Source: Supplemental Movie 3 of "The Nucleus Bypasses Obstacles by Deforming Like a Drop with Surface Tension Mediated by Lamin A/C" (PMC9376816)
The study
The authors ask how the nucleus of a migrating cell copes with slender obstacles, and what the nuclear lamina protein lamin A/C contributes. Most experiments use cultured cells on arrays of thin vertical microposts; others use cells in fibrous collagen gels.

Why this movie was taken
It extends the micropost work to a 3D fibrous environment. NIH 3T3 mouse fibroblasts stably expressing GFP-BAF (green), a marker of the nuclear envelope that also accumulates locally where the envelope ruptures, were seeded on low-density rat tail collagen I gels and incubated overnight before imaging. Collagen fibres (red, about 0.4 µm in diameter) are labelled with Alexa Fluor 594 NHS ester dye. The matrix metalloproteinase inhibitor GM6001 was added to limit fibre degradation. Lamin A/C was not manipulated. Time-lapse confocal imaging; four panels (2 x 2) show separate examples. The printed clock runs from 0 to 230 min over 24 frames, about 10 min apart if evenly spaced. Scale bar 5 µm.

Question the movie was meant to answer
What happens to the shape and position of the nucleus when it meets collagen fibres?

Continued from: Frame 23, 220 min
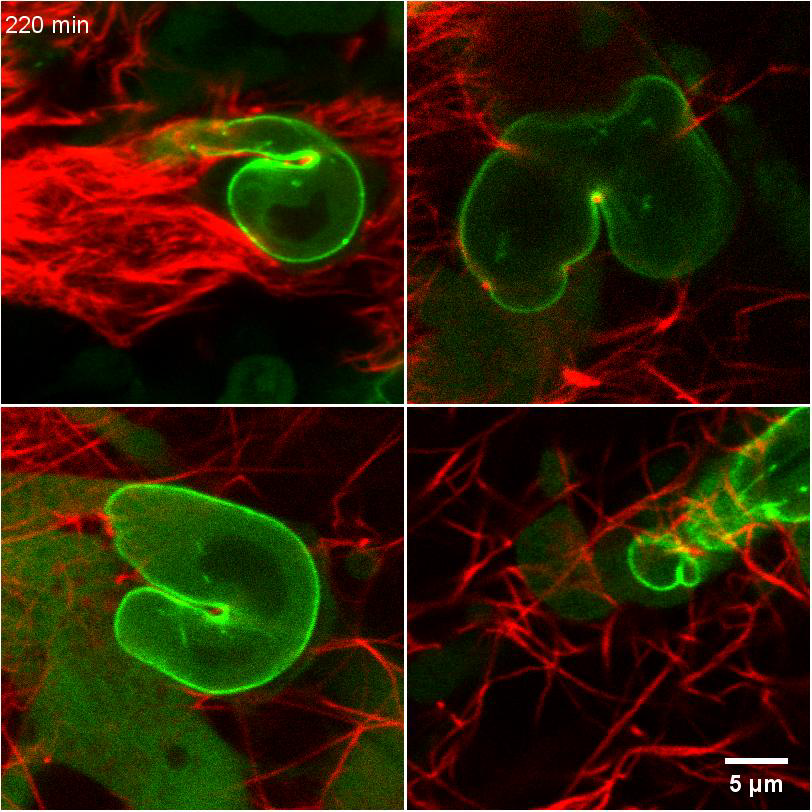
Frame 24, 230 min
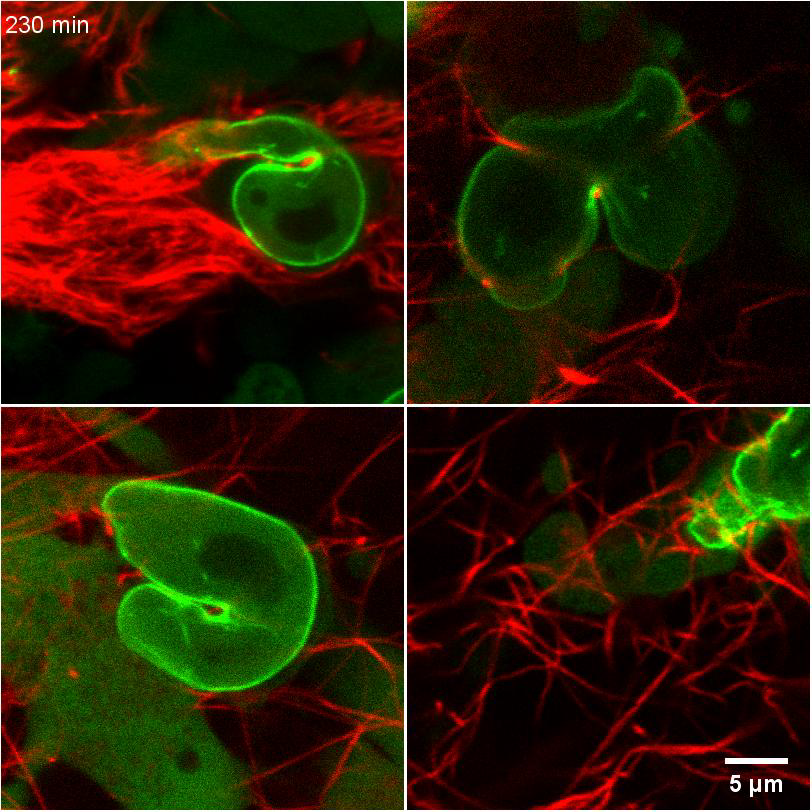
The lower-right nucleus frees most of its remaining tail, in the largest step of its passage so far. Its rear edge jumps nearly 5 µm forward, and the smooth trailing lobe and small folded-off lobe disappear, leaving a compact, crumpled, BAF-bright mass among the fibres. No envelope-lined fragment remains behind in this section, only diffuse cytoplasmic GFP-BAF, so the small lobe was probably still joined. Once little volume remained, sustained pulling probably drew the tail through quickly, although motion in depth could contribute. The brightness could reflect gathered envelope, rupture sites or both.

The other three nuclei end the movie still held. The upper-right knob extends another 0.7 µm or so past its fibre with a tighter neck, while its cleft tip barely moves; the fading right lobe suggests some change of plane. The lower-left envelope now closely rings the collagen at its cleft tip. The upper-left hairpin also holds, and its lost rim spot fits a transient fold. Nuclei thus accommodate fibres by deep, lasting local indentation, and one largely slips past.

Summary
Each fibroblast moves a nucleus through collagen that GM6001 leaves largely uncleaved. Cytoskeletal forces probably drive the nucleus, while the lamina and chromatin resist deformation. A thin fibre holds back one patch of envelope and the rest flows around it, so the envelope folds into a sharp cleft with otherwise smooth lobes on either side.

All four nuclei were deformed at 0 min. The upper-left stays a hairpin and moves only as its collagen moves. The upper-right keeps its fibre-tipped cleft, but from 130 min its leading side advances: the bridge beyond the fibre widens from about 2 µm at 120 min to nearly 6 µm at 220 min, and a knob grows past another fibre. The lower-left drapes around its fibre, its upper lobe reaching about 7 µm past the cleft tip between 40 and 120 min.

The lower-right nucleus makes the most progress. Lobes beyond its fibres swell by 40 min and its trailing lobe disappears by 190 min. The remaining tail shortens from about 11.5 µm at 170 min to 5.5 µm at 220 min, then largely clears the near contacts by 230 min. Changes of focal plane accompany many of these shape changes.

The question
Nuclei meeting collagen fibres fold locally around them, forming deep clefts with collagen at the tip. Three remain hooked for the whole movie; two of these, the lower-left (40 to 120 min) and the upper-right (130 to 220 min), still move much of their volume past the fibre, with no visible splitting. The lower-right squeezes past its near contacts (170 to 230 min), but its crumpled tail is still among fibres at the end.

The movie answers clearly for shape and partly for position. First contact precedes the movie, and single optical sections cannot fully separate migration from tilt. Cleft tips stay sharp without a clear rupture burst. In the same study's 5 µm micropost movie (Movie 1), tips are also BAF-bright in a nucleus that keeps moving past posts, so brightness there need not mean rupture, but GFP-BAF alone cannot exclude small ruptures. Lamin A/C's role is not tested.

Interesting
1. A GFP-BAF focus appears beside the lower-right nucleus's leading lobes by 20 min, becomes a bright mass by 60 min and is carried out of the field by about 120 min. It could be chromatin herniated through a rupture on the lobes that had already passed the fibres, rather than at a cleft tip. In laser-ruptured mouse fibroblasts, DNA protrusions are more pronounced after 60–70 min than in the first 10 min [PMC9617480]. Confidence is moderate, since the mass sits at the field edge. A nuclear-localised fluorescent protein should leak out when it appears, and a DNA dye should fill it.

2. That nucleus's rear edge accelerates: about 2 µm in the first 140 min, 2 µm more by 190 min, 3 µm more by 220 min, then nearly 5 µm in the last step, with the surrounding collagen almost unchanged. Resistance may fall once little volume remains, or a fibre may slip. Confidence is moderate for the acceleration and low for its cause. Fast volumetric imaging with fibre tracking, plus acute myosin inhibition, would test this.

3. The upper-right nucleus has a broad, smooth concavity against a rounded, GFP-poor body about 17 µm across, whereas its fibre makes a sharp cleft. Obstacle width may set indentation shape. The contrast is clear, but the body could be a vacuole or an unlabelled cell. A membrane dye would identify it, and obstacles of graded width would test the idea.

4. A fifth nucleus beside the upper-left cell trails a BAF-bright tail, from which a fine BAF thread runs to a BAF-bright rod in a neighbouring cell at 30 min; the two then separate. This could be a chromatin bridge, which is known to put joined nuclei under tension [PMC12528419], or a nuclear tail torn on collagen. Confidence is low. A DNA dye and imaging from the preceding division would decide.

